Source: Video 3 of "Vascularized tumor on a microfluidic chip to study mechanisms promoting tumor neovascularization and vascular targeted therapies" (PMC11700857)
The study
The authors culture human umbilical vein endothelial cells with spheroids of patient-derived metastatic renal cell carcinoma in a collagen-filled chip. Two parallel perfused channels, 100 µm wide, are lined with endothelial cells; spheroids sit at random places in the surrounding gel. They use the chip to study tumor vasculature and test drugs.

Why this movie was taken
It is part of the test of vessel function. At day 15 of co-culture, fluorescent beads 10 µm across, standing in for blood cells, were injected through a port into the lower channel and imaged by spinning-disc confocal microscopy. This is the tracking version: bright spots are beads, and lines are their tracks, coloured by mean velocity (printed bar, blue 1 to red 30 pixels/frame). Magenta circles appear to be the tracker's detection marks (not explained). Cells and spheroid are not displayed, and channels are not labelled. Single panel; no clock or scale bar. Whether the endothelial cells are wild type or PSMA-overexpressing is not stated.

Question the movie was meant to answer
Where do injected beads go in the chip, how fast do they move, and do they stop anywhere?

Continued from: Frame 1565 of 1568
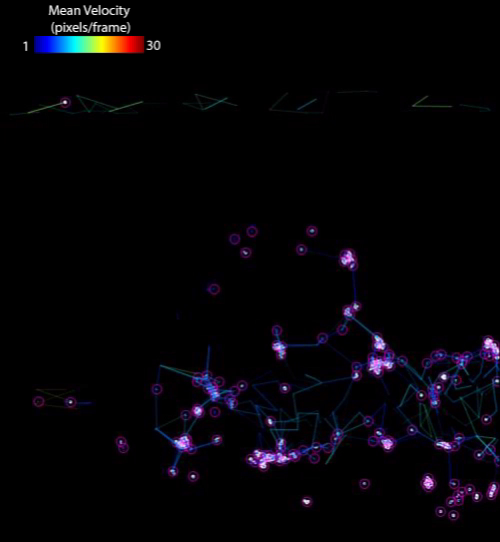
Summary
Endothelial cells line two channels in this chip and sprout into the collagen; a sprout passes rigid 10 µm beads only if its lumen is open, wide enough and joined to a channel. The study's companion recordings of this same field show a carcinoma spheroid about 0.9 mm wide spread across the injected channel, with sprouts from both channels around it. By frame 25 beads were in the field, two inside the spheroid's outline, and by frame 149 flow carried them along the injected channel and up the spheroid's margin in single file. Beads then lodged and accumulated: the older file packed at its tip by frame 553, yet beads passed beyond it, and the cluster at the spheroid's shoulder grew and persisted. Pressure came in pulses (strongest near frames 311, 604, 926 and 1099, then every 50 to 120 frames or so): held beads on opposite sides of the channel jumped apart by about 3 to 13 µm, then relaxed, while flow surged and died down. Beads appeared intermittently in the opposite channel from frame 196, ran downstream and stalled or reversed with the pulses. The side paths are probably endothelial vessels, but clefts in or beside the spheroid cannot be excluded.

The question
Largely answered. Beads travel along the injected channel, enter sprouts on its far side, the spheroid's margin and the spheroid's outline (frames 149, 469, 681, 1149), and run along the opposite channel (frames 273, 553, 681, 1021, 1501). No bead was detected between the opposite channel and the spheroid in any frame examined, and beads in that channel came in at its upstream side where entry could be seen, so bridging vessels are unproven and entry from outside the field is favoured. Tracks are mostly slow in side paths and low to middling in channels, but surges in the opposite channel exceed 100 µm per movie frame, too fast for the tracker, so the drawn velocities under-report them; without a clock, speed per second is unknown. Beads do stop: at branch mouths, along channel edges, in sprouts and at the spheroid's shoulder (frames 837, 1149, 1565), some for most of the movie.

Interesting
First, the same sites keep capturing beads, while a few pass: beads were seen moving along the spheroid's margin to its shoulder (frames 127–142, 623–640 and near 1110). Lumens may narrow there, so rigid beads wedge; adhesion to endothelium is the alternative. I am moderately confident of wedging, since pulses and pressure falls shift the beads. Lumen reconstruction from endothelial staining, smaller beads and deformable red cells would test it.

Second, the tissue behaves elastically. Held beads jump outward at each pulse and then relax, and beads inside the spheroid's outline go in at pulses and creep back between them. Pressure is probably distending soft collagen and its vessels, which could change lumen width and resistance. I am confident of the shifts, moderately so of their cause. Recording port pressure while imaging vessel walls and gel-embedded markers would test it.

Third, the channels share pressure: at eleven pulses with beads in the opposite channel, those beads stalled or stepped back for a few frames, then ran downstream again. A common outlet, the gel or bridging vessels could transmit this. Endothelium there would see briefly reversing shear; sustained low oscillating shear promotes inflammatory signalling in cultured human endothelium (PMC5852506), though these reversals are short. I am confident of the coupling, not of its path. Closing each port in turn, with tracer beads and faster imaging, would locate it.

